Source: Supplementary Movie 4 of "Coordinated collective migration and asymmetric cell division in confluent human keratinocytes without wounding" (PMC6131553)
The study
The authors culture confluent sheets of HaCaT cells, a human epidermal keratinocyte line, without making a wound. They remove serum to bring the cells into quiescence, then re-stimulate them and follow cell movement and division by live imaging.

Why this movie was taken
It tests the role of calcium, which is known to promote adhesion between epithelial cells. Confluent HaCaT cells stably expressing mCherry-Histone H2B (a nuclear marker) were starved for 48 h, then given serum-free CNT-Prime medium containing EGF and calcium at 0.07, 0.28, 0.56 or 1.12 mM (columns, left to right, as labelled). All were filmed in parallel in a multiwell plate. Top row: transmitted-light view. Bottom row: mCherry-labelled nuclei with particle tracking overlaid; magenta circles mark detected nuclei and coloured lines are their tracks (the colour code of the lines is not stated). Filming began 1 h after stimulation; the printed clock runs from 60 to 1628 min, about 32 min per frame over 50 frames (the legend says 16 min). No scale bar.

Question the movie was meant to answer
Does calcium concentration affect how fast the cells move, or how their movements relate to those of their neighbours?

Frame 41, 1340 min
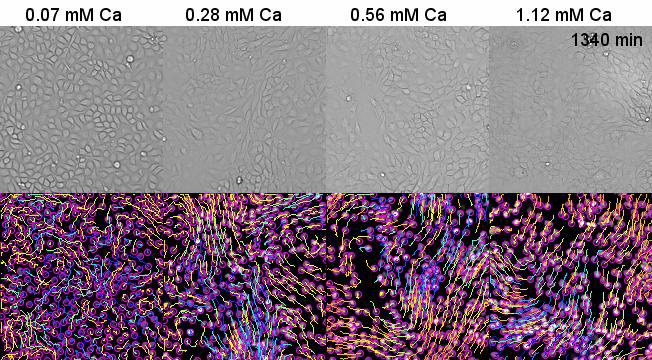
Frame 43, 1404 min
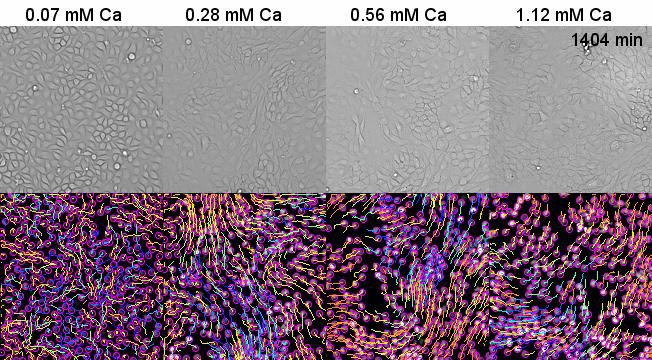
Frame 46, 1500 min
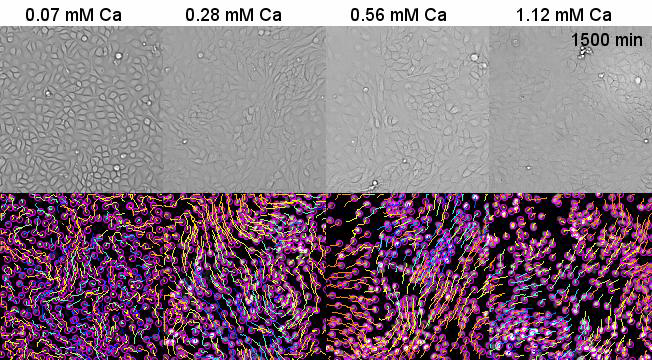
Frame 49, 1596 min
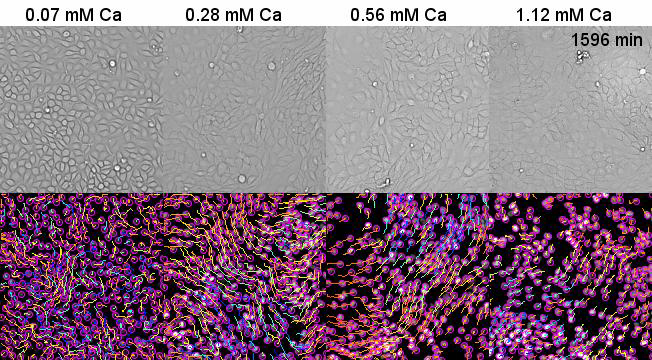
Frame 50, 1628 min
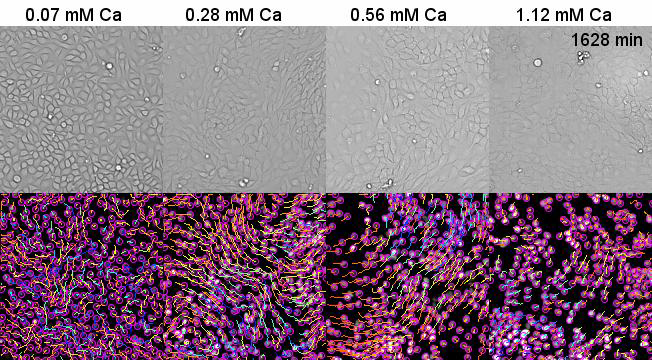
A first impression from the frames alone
The 1.12 mM sheet slows while much of it is thinning, which argues against simple crowding as the brake. Seen: track tails shorten strongly from about frame 43 to frame 50 while wide nucleus-poor areas open between groups. Short tails belong to widely spaced nuclei as well as to those in the crowded cluster, and many neighbours still lean the same way. Established: epithelial sheets often slow as density rises. Inference: here cells slow without a field-wide rise in nuclear density, so the brake is more likely within cells or junctions (maturing adhesion, early differentiation with cell spreading, fading EGF signalling). Sparse nuclei in a sheet without an evident tear imply large flat cells. The summary left crowding open; these frames weaken it.

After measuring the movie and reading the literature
Skin-cell sheet slows without local crowding
In one high-calcium field the skin-cell sheet loses about 60% of its speed over the last five hours while its nuclear density stays nearly constant, and thinning and thickening patches slow about equally, so local crowding is unlikely to be the brake there; the cause is untested and a slow-down of this kind is already plotted in the paper.

A quiescent keratinocyte sheet that is re-stimulated moves in a burst and then stops. The first reader noticed that in the highest-calcium well it slows while seeming to thin, and argued that crowding is not the brake. What that claim most needs, junction and differentiation stains, an ERK reporter and late EGF re-addition, cannot be done on a movie, so the cause stays untested.

The slowing is real in this one field. Label-free flow falls from about 5 px per frame at frame 40 to about 2 at frame 49; nuclear tracking and nuclear-row flow agree. All 4 quadrants slow, but the top-left leads by several frames. The 0.28 and 0.56 mM fields still move at 4-5 px, and alignment here drops from 0.85 to 0.57.

The thinning is modest: 318 nuclei at frames 30-36, 296 at 41-43, 285 at 47-49, against 278 at the start. Nucleus-poor area returns to its starting 3-4%. "Without a rise in density" is the better wording.

The reader's proposed test could be run. At frames 47-49 median nuclear speed is 2.1-2.2 px in 5 of 5 Voronoi-area bins. Of 231 patches followed with the flow, 53 thinned ones keep 46% of their speed, 143 unchanged ones 46% and 35 crowded ones 53%. Against this, smoothed flow is slightly slowest in the densest bin late (1.8 against 2.0-2.3 px). Local crowding is at most a small part of the brake in this field.

That does not place the brake inside cells or junctions. The same laboratory later described edge-to-centre flow, thinning near edges, and compression opposing the motion. A field upstream of that compression would thin and stall, perhaps one side first, as seen here. Its position is unknown.

A junction-specific brake is weakened by the paper: in Fig 2a (3 experiments) mean speed at 1.12 mM overlaps 0.28 and 0.56 mM. One dense 0.07 mM panel of Movie 5 slows about threefold with 273 then 267 nuclei, though that flow is near the method's floor. Its 730/mm2 panel and the serum panel of Movie 2 slow while nuclei increase, so they do not separate the causes. Sparse cells do not clearly slow, which depletion of EGF by many cells could explain.

I conclude that this is the falling limb of a burst the paper already plots, arriving early in one field. Fading propulsion is most likely (48%); a stall from compression out of view is close behind (36%). What remains new is only the lack of a clear density-speed relation in this field. Garcia 2015 could not be opened.

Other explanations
1. Stall caused by compression outside the field, about 36%. FOR: the same group's later paper shows flow from well edge to centre, density falling near edges and rising centrally, and a model in which central compression stops the flow; the field is small, its flow nearly unidirectional, its halt early, and the slowing starts in one quadrant. AGAINST: position in the well unknown; a poorly coordinated low-calcium sheet also slows. This is still crowding, only not local, and the movie cannot exclude it.
2. Junction/adhesion maturation or early differentiation specific to high calcium, about 8%. FOR: the slowest of 4 wells is 1.12 mM. AGAINST: Fig 2a, n=3 experiments, 1.12 mM mean speed overlaps 0.28 and 0.56 mM; one low-calcium panel slows at flat count. No marker measured.
3. Passing vortex or stagnation zone, about 5%. FOR: swirls occur, direction turns, order falls. AGAINST: 4 of 4 quadrants decline for about 10 frames. Recovery after frame 50 cannot be seen.
4. Local crowding, about 3%. FOR: densest bin slightly slowest at frames 44-49. AGAINST: thinned patches slow as much as others.
5. EGF consumption rather than desensitisation is a variant of the best explanation: sparse cells keep moving while denser ones slow. Not separable here.
Tearing: no free edges seen, but resolution is poor; large flat cells are not shown either.

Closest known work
Nearest opened: PMC9371707 (passages), same laboratory and cell line: re-stimulated sheets flow edge to centre, density falling near edges and rising centrally, and in its model compression stops the flow. Differs: serum, 96-well plates, no calcium series. PMC6131553 (source, opened): same experiment and same fall of mean speed. PMC5990758 (opened in passages): MDCK without proliferation, speed rises with effective cell radius; this field shows no such clear relation. PMC7404176 (opened in passages): MDCK velocity falls as density rises, with junction maturation; cites Garcia 2015 for junctional assembly dominating the slowing. PMC4687586 (Garcia 2015): tried, not in the open collection, so the most relevant precedent is untested.
Left as new: only the lack of a clear relation between slowing and local density or thinning, in one field.

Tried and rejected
Overlay artefact: rejected, the unannotated row slows equally. Repeated frames: rejected. Local crowding by Voronoi area, density within 20 px and followed patches: no more than a weak late trend. Slowing confined to the crowded cluster: rejected by quadrants. Perfectly simultaneous slowing: rejected, top-left leads. "Much of the field thinning": weakened. Calcium-specific brake: weakened. Detector thresholds 14-26 change counts in this well by under 2.5%.

